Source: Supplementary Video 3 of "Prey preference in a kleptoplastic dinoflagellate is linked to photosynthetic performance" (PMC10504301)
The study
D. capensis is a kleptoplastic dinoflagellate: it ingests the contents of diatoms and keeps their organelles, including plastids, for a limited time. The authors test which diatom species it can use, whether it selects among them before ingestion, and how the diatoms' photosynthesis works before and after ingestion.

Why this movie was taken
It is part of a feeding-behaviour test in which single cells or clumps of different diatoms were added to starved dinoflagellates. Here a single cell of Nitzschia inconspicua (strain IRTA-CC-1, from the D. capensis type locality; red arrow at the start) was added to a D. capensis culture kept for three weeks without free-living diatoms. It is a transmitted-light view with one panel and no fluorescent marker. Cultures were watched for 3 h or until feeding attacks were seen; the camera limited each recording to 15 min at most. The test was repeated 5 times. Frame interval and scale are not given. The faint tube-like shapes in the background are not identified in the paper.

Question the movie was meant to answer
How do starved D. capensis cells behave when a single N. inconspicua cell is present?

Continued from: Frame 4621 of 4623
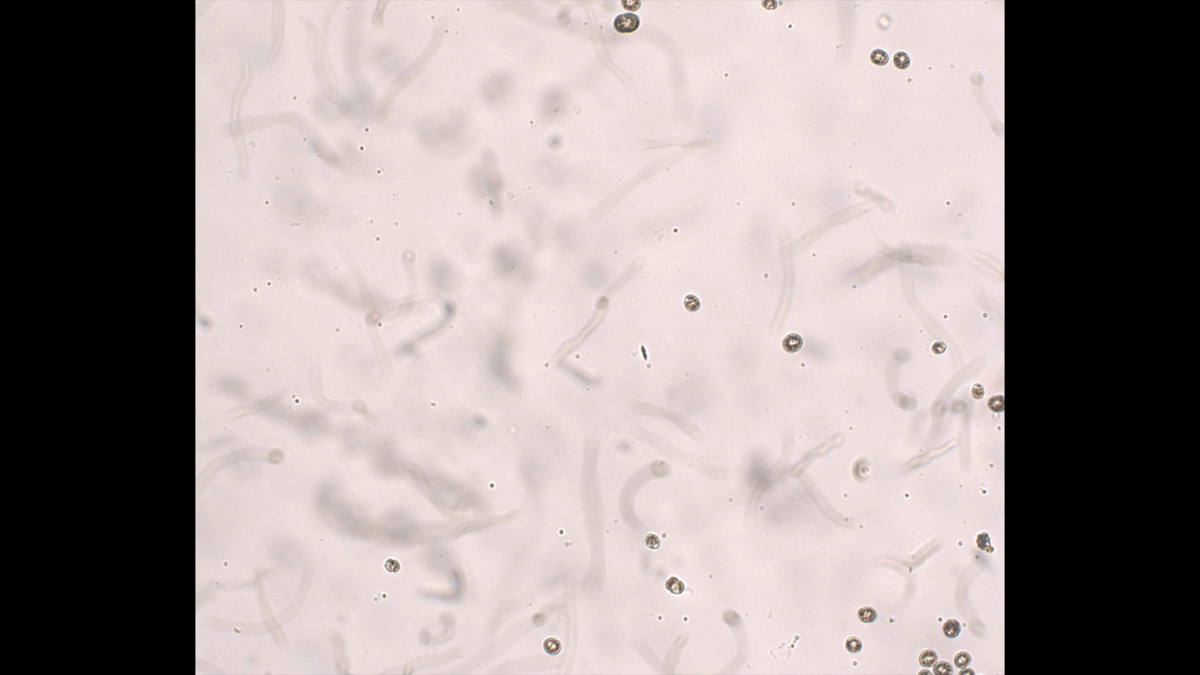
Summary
*Durinskia capensis* keeps plastids taken from diatoms only for a time, so it must find and feed on new ones. Here starved predators shared the dish with one *Nitzschia inconspicua*. No frame interval is given, so times are frame numbers. Many predators swam throughout, leaving trails probably recorded during the exposure, while others rested and sometimes departed. The diatom was jostled at first (before about 170), then glided along its own axis for the rest of the recording. A surge or jolt (657–681) scattered many predators, but swimming resumed quickly. Predators then crowded repeatedly around one another (about 691–871), in gatherings that soon dissolved. Swimmers turned or paused beside the diatom in a series of brief contacts (881–953), and none stayed. The diatom ran in near-circular arcs about five lengths across, with lasting reversals near 660, 3350, 4100 and 4525, short back-and-forth steps near 2260 and 2660, and one straighter run (3700–4090). This fits propulsion by mucilage secreted through the raphe. It was still gliding at the end, so it had not been emptied.

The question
Starved *D. capensis* kept swimming, resting and meeting one another, and did not visibly attack the single *N. inconspicua*. Swimmers touched or passed it often, but bodies lay close to it no more often than at random places around it (about 26% of sampled frames in both). Around the crowded central cell, bodies were present in every sampled frame from about 577 to 937. In the companion movie with one *N. captiva*, a predator seizes the diatom, stays on it and is joined by another. The authors report that attack within 6 minutes, and none on single *N. inconspicua* during 3 hours in five repeats. So the answer is clear for this recording: no capture, and no detectable attraction. It cannot resolve a feeding tube or chemical sensing, and so cannot separate failure to detect the prey from rejection. The authors also report that a clump of *N. inconspicua* was approached and attacked but then left without feeding, which suggests that prey amount affects approach and that rejection also occurs. Yet *D. capensis* kept with this species maintained its plastids for 63 days in earlier work (PMC6642167), so it is not simply unusable.

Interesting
First, swimmers gathered around other cells (691–871), far more than around the diatom. This could be mating, mutual inspection or leakage from a damaged cell. I am sure of the crowding, though repeated trail ends inflate counts, and unsure of its cause. High-speed tracking, DNA staining for nuclear fusion and following isolated pairs would test it.

Second, the diatom's axis turned one way when it moved with one end leading and the opposite way when it reversed, at roughly 25 degrees for each length. Circling has been seen in *N. ovalis*, with curvature matching its raphe (PMC11962607), and another raphid diatom mostly keeps its sense of curvature on reversal (PMC13056149). I am confident of the gliding and reversals, less so of the raphe as the cause. The straighter run suggests that contact along the raphe can change. Tracking it without predators, while imaging its contact with the glass, would test this.

Third, some dinoflagellates stayed settled for long periods while others settled or left, and one probably spun or bobbed in place (4001–4581). Resting may save energy, or reflect a cell-cycle stage. I am confident that individuals switch, but the function is a guess. Tracking individuals with and without prey, then measuring DNA content, would test it.

